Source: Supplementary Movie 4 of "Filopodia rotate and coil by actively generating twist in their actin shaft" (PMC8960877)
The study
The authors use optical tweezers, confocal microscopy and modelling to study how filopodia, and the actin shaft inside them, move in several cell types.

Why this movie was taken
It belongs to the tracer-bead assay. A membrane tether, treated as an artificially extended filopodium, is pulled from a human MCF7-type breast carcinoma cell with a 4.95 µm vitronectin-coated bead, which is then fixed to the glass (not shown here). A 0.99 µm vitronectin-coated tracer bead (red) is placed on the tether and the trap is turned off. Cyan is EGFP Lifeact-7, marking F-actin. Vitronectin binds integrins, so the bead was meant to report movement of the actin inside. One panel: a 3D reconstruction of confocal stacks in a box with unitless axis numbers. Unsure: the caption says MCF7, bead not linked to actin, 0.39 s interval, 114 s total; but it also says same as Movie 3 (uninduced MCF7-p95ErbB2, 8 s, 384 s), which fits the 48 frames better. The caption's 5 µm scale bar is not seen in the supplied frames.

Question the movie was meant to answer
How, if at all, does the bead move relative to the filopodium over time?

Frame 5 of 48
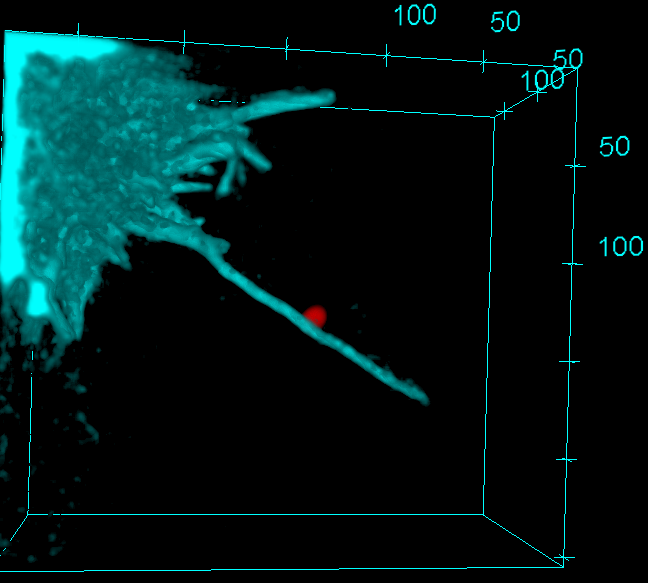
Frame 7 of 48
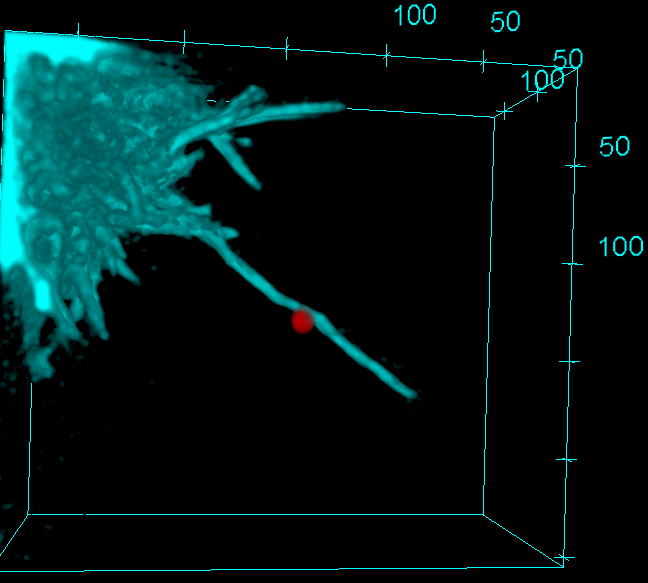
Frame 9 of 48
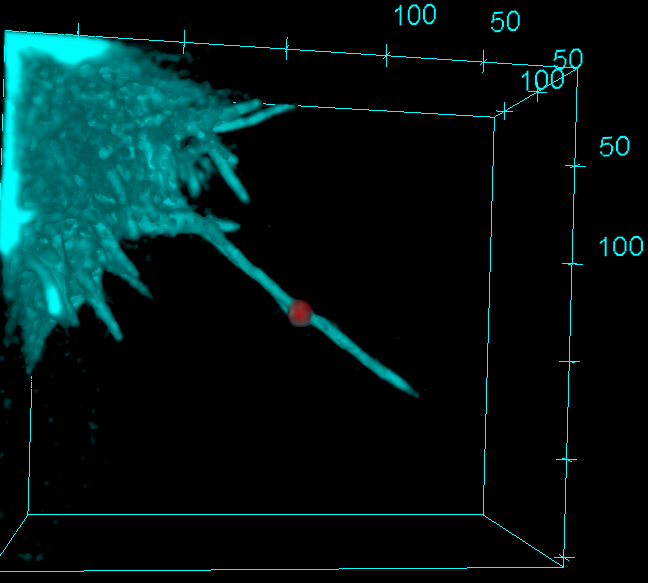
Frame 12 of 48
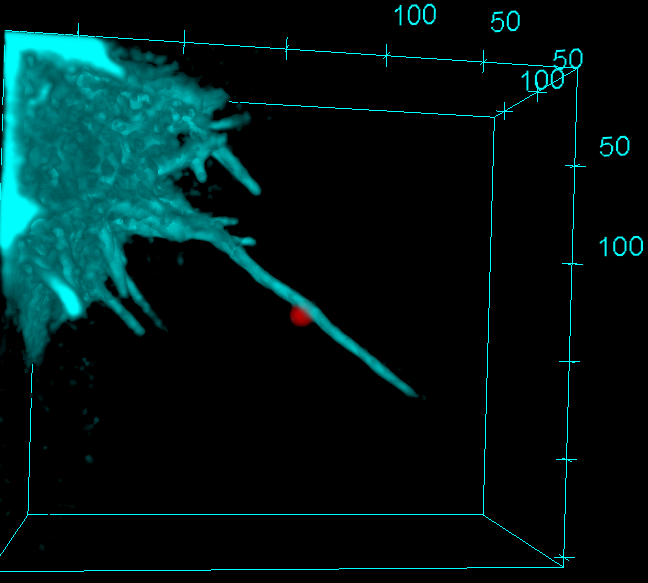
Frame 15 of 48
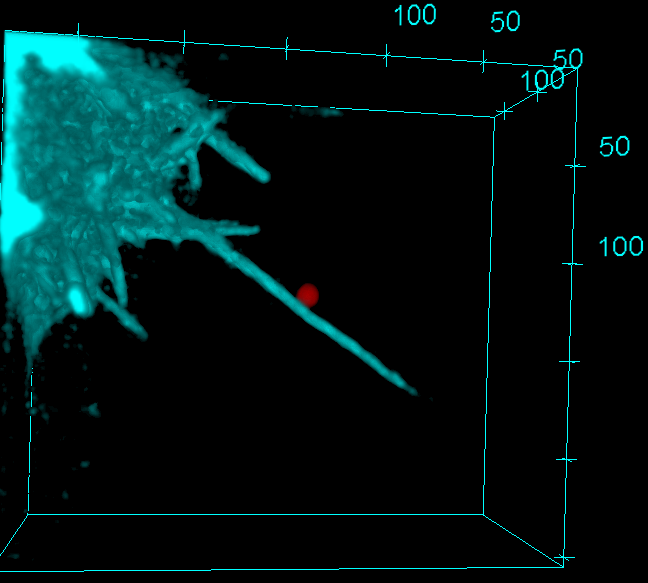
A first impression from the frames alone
Turning speeds up while the outer actin shaft is thin, and slows after it refills. Frames: taking each arrival at the flank facing the forked protrusion (about frames 5, 10, 15, 21, 23, 27, 31, 38, 46), turns last about 5-6 frames early, about 2-4 frames during frames 21-31, and about 7-8 frames afterwards. The fast stretch coincides with thinning, gapping and refilling of the outer shaft. By my eye, cellward steps at the same phase are also quickest then, so the advance per turn stays near half a bead diameter. Inference: the tip-side actin may act as a torsional and axial brake, anchored near the large bead. Weakening it would free the inner shaft to turn and flow inward together like a screw. Alternatively, the same rise in pulling from the base could speed the bead and thin the outer shaft. The 21-23 turn could be a back-and-forth swing, and this is one tether.

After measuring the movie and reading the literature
Bead's turning varies, but no actin brake shown
In one recording, a bead circling a pulled cell protrusion turned fastest while the actin beyond it was thinnest, but its inward travel did not quicken and its later slowing did not follow further return of that actin, so a brake made of outer actin is not shown.

What the proposal needs was mostly missing or came out against it. There is 1 tether and 1 thinning event. Cutting the outer actin, faster imaging and other tracer-bead movies are unavailable; Movie 3 is the same recording.

The two halves of the observation are real. The tracer bead circles about 8.7 times while creeping cellward. Viewing every frame and tracking it gives turns of about 5-6 frames early, 3-5 in the middle and 6-9 late, matching the peaks in the paper's Fig. 2f at 8 s per frame. The actin beyond the bead thins, gaps at frames 24-25 and returns to only about half, while the cell-side shaft keeps its width.

The link between them is weak. The fastest turns do overlap the thinnest shaft, with a strong early correlation (-0.77), but that compares two slow trends. Across 8 turns the relation is not significant, and shifted versions of the record do as well 41% of the time. After frame 29 the outer actin is flat, yet turns keep lengthening. Early turns, with the thickest outer shaft, are quicker than late ones. A graded brake predicts the opposite.

The claimed inward speed-up is absent: 2.23 px per frame early, 2.02 in the fast stretch, 1.46 late, after removing the circling. Advance per turn falls by about a third into the fast stretch, but its later rise is within error. Over the whole record, position follows turn number and time equally well, and spin and travel both slow late. So I do not claim that spin and flow are generally unlocked.

The thin stretch starts at the far end and spreads cellward, as a lapse of actin supply or attachment at the holding bead might do. That is inference, helped by actin gaps in pulled axonal tubes (PMC13578904) and in Movie 10. A side filopodium bridging to the tether base at frames 17-25 fits the fast stretch equally well. SI Fig. 4 stills of another tether offer an ambiguous hint: quicker bead movement early with a thin far end, but movement again later with a full shaft.

The paper plots the uneven turning without discussing it in the passages read, and SI Figs 4-6 do not test the link. A torsional release on severing stays possible, at low odds.

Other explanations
1. Tip-side brake (reader), about 15%. For: overlap in frames 19-27 (1 event); SI Fig. 4a stills of a HEK293T tether show a thin far end at 0-52 s while the bead goes from below to top by 78 s, then a fuller shaft while it stays on top to 260 s. Against: there the bead moves again at 286-364 s with a full shaft; here the early thick-shaft turns beat the late ones, no axial release, turn-by-turn tests not significant. A torsional brake released only by severing survives.
2. Base event, about 15%. For: a side filopodium meets the tether base at about frames 17-18 and clears by about 26. Against: projected contact, 1 event.
3. One common drive from the base moving bead and thinning the shaft, about 10%. For: late spin and travel slow together; whole-record fit does not separate them. Against: cellward speed does not rise in the fast stretch.
4. Quick turns are swings at 8 s sampling, about 5%. For: steps near 180 degrees. Against: front/behind cues agree with one direction; neighbouring turns are also short.
5. Rendering or bleaching makes the gap: unlikely. Cell-side shaft keeps its width; Movie 3, a second rendering of the same data, shows it beside the holding bead.

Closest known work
PMC8960877 (opened; source): same bead, same turns plotted; one frequency, no outer-shaft analysis.
PMC13578904 (opened, passages; nearest outside paper): actin in tubes pulled from axons grows and retracts cyclically; a discontinuity coincides with a force drop and is read as detachment from the bead. Same: outer actin gap in a bead-held tube. Differs: neurons, force and not bead spin.
PMC5736583 (opened, passages): free growth cone filopodia retract and screw-rotate together; no thinning test.
PMC9068697 (opened, passages): cofilin-decorated bundles and severing; no spin rate.
PMC6689027 (not opened, abstract only): trapped-bead pulling on filopodia.
Bornschlogl 2013, PMC3839779 (tried, unavailable; title only): retraction force and reversible tip tethering.
Left as new: only the time overlap of faster turning with a thin outer shaft in 1 tether, and a lower advance per turn then.

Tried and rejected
Brake by outer actin as a graded effect: not supported. Screw of constant pitch across the early and fast windows: intervals do not overlap, but the whole record does not decide. My own first wording, that pitch halves and spin is not locked to travel, is withdrawn: after phase correction the fall is about a third, late travel slows too, and one front-phase step of 0.8 px shows the per-turn noise. Per-turn advance versus period: rho 0.67, 0.62, 0.40, none significant, 8 turns each. Thin stretch as cargo at bead speed: edge faster and threshold-dependent. Patch correlation velocity: unstable. Movie 3 as replicate: same recording. Lag scan: no clear lead. Front/behind signs were assigned by eye.

